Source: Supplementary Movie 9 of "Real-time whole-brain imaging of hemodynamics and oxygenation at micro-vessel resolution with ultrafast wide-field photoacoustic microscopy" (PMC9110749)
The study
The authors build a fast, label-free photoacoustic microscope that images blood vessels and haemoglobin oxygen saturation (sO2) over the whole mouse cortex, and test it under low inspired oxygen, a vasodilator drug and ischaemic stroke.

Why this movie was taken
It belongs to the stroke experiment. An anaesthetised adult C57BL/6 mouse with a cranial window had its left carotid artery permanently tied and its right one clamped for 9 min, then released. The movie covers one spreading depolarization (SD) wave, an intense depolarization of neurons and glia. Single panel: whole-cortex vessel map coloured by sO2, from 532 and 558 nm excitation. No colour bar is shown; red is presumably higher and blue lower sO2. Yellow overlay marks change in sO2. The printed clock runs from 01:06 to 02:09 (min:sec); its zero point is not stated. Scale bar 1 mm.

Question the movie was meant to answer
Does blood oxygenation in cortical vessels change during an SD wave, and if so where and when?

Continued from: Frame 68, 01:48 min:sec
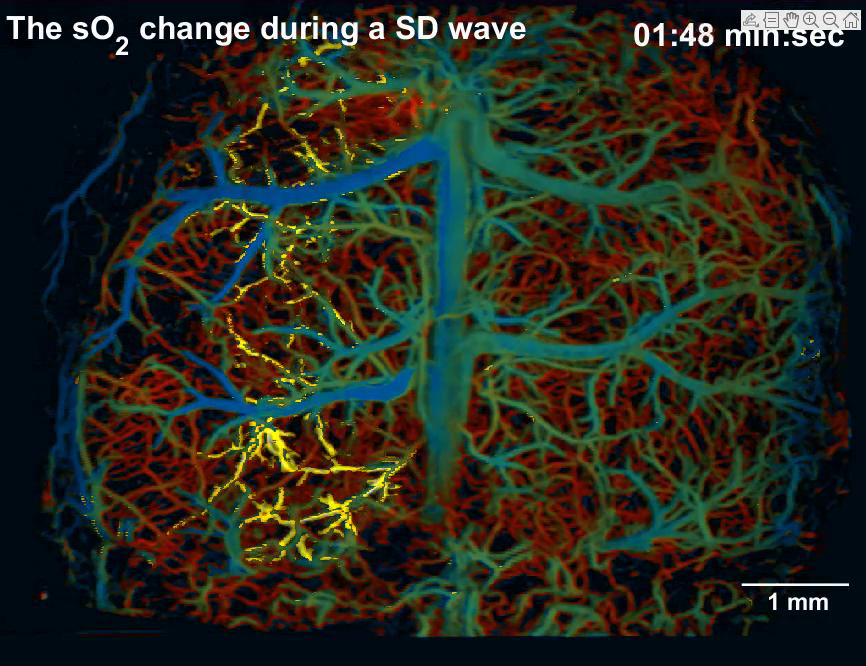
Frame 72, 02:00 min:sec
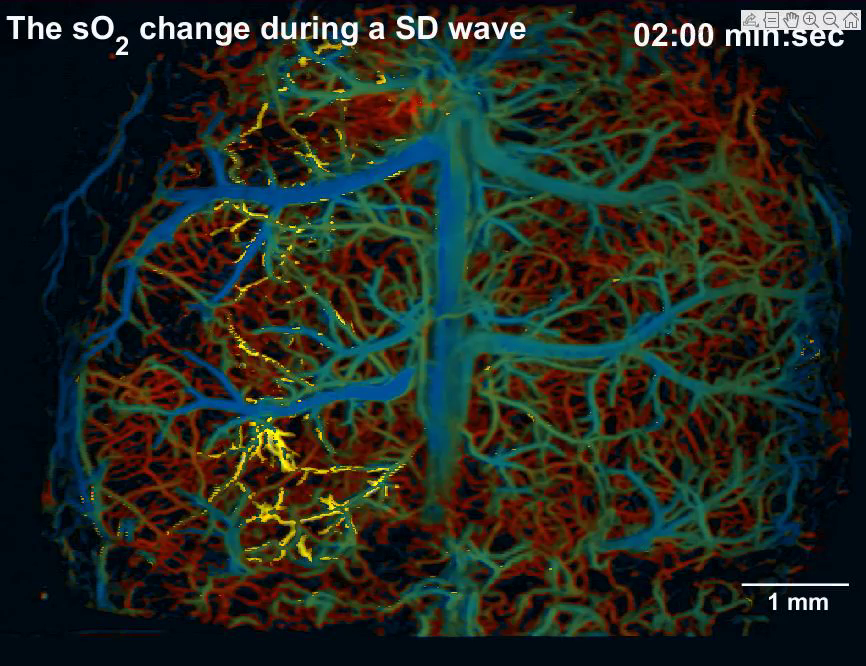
Recovery of oxygen balance now reaches the later-recruited territory beyond the second large vein, but vessel by vessel. A short vessel running from that vein on its midline side breaks up by 01:54 and is almost unmarked by 02:00. The branching vessel near the midline keeps losing marks from its sinus-side end. Vessels nearer the far end stay more densely marked, and remnants persist around the starting patch after two minutes. My earlier suggestion that fading follows recruitment order therefore holds only loosely; local perfusion and each vessel's arteriolar or venous role probably matter too.

Late in the interval, the sinus, second large vein and large veins across the midline shift toward lower sO2 again, so the apparent easing of the shared dip did not last. Marks have now faded through both a partial venous rebound and a renewed fall, making shared drift alone a poor explanation. The front gains no ground.

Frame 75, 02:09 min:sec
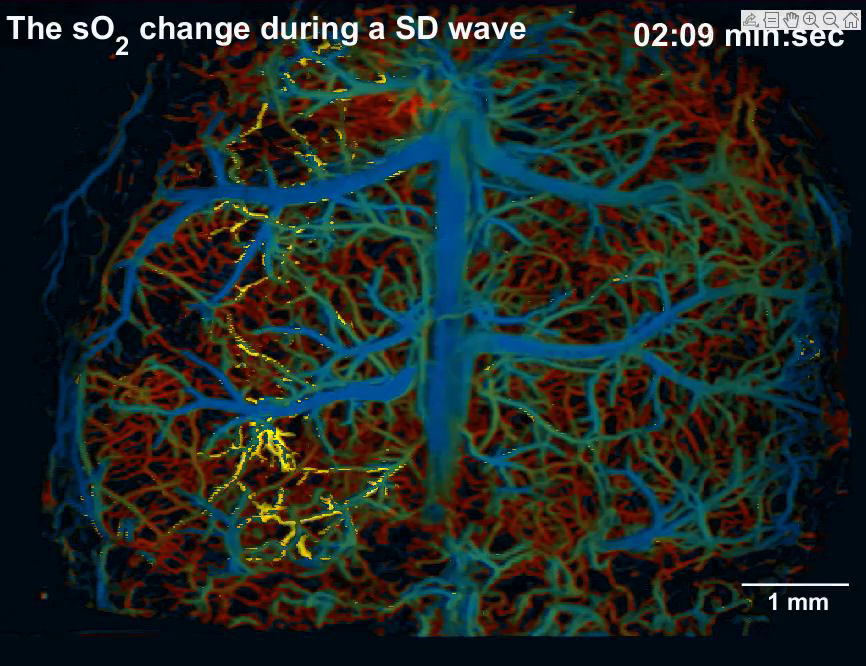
Venous oxygen keeps falling in both hemispheres, while the marked hypoxia continues to clear from the depolarized territory. From 02:00 to 02:09 the large veins across the midline desaturate further, more slowly at the end. The sinus, previously oxygen-poor mainly along the side fed by the affected hemisphere, becomes low in sO2 across most of its width. This fits streams from the two hemispheres running side by side with little mixing, so the opposite cortex now also returns poorer blood. A systemic fall in oxygen delivery remains likely, though wavelength drift could mimic it.

About a quarter of the remaining overlay disappears in these 9 s, close to the earlier rate, so recovery has not paused. Remnants persist at the origin and are densest beyond the second large vein, so it is incomplete at 129 s. Local hypoxia in constricting small vessels thus spread through the hemisphere on the tied side at roughly 2–4 mm/min, stalled by about 80 s and largely faded. That supports SD with spreading ischaemia, but without electrical recording, depolarization itself is not shown here. Absolute sO2 in the marked vessels also cannot be read, since they still lie beneath the overlay or in a falling background.

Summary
Arterioles feed the cortex, capillaries release oxygen, and veins collect the blood into the midline sinus, so haemoglobin sO2 shows supply against demand. Before the event (clock counting down from 01:06), veins of the hemisphere on the tied-carotid side were already oxygen-poor, and more of them desaturated by 00:12 while their counterparts across the midline held nearly steady. Small vessels beside the large lateral vein became hypoxic from +00:03. The change then spread both ways along that hemisphere at roughly 2–4 mm/min, passed the second large vein by about 00:45, and nearly stopped by 01:24, some 3 mm from its origin. That pace fits depolarizing cells releasing potassium and glutamate onto their neighbours. In the study's vessel-signal movie the same vessels lose signal at the same time, so constriction probably cuts supply as pump demand rises. Marks began to fade near the origin and the sinus from about 01:00–01:24, later beyond the second vein, and had largely but not fully cleared by 02:09. Meanwhile, venous sO2 rose in both hemispheres until about 00:51, then declined, dropped abruptly at 01:27–01:30, eased briefly and fell further. A body-wide change in oxygen delivery or measurement drift is the probable cause.

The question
Yes. Cortical vessel sO2 falls in a pattern that fits SD: the study's legend defines the overlay as local hypoxia accompanying vasoconstriction. It begins focally at +00:03 to 00:06, spreads through neighbouring microvessels of one hemisphere by 01:03, and reaches almost its full extent by 01:12–01:24. By then the first territories have lost about a quarter to a third of their marks, and at 02:09 the footprint is much reduced but present. Large veins are mostly unmarked, and the opposite hemisphere shows only scattered specks. The size of the fall cannot be read, because the overlay has no scale and hides the vessels beneath it. It also follows vessels that constrict and misses other sO2 changes, such as those in the opposite veins at 01:27–01:30. No electrical recording confirms depolarization.

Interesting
First, veins of the affected hemisphere desaturated before the focal onset, which lay beside the most oxygen-poor large vein. In other work, supply–demand mismatch triggers SD in the penumbra (PMC9259535), so a supply shortfall may have triggered this wave. Confidence is low to moderate from one event. Recording blood flow and cortical potential over repeated events, and raising inspired oxygen beforehand, would test this.

Second, a branching vessel near the midline became marked along about 1.3 mm within 3 s. Its signal had already dimmed from the end away from the sinus, so the change probably ran toward the midline over 6–9 s, several times faster than SD. Constriction conducted along an arteriole's wall fits best, with moderate confidence. Faster imaging of diameter and flow direction would test it.

Third, the footprint stayed in a medial band, largely sparing lateral cortex, and stalled beyond the second vein. Perfusion may set which tissue depolarizes, or the overlay threshold may hide weaker changes. Confidence is low. Imaging extracellular potassium or neuronal calcium alongside unthresholded sO2 would show the wave's true limits.

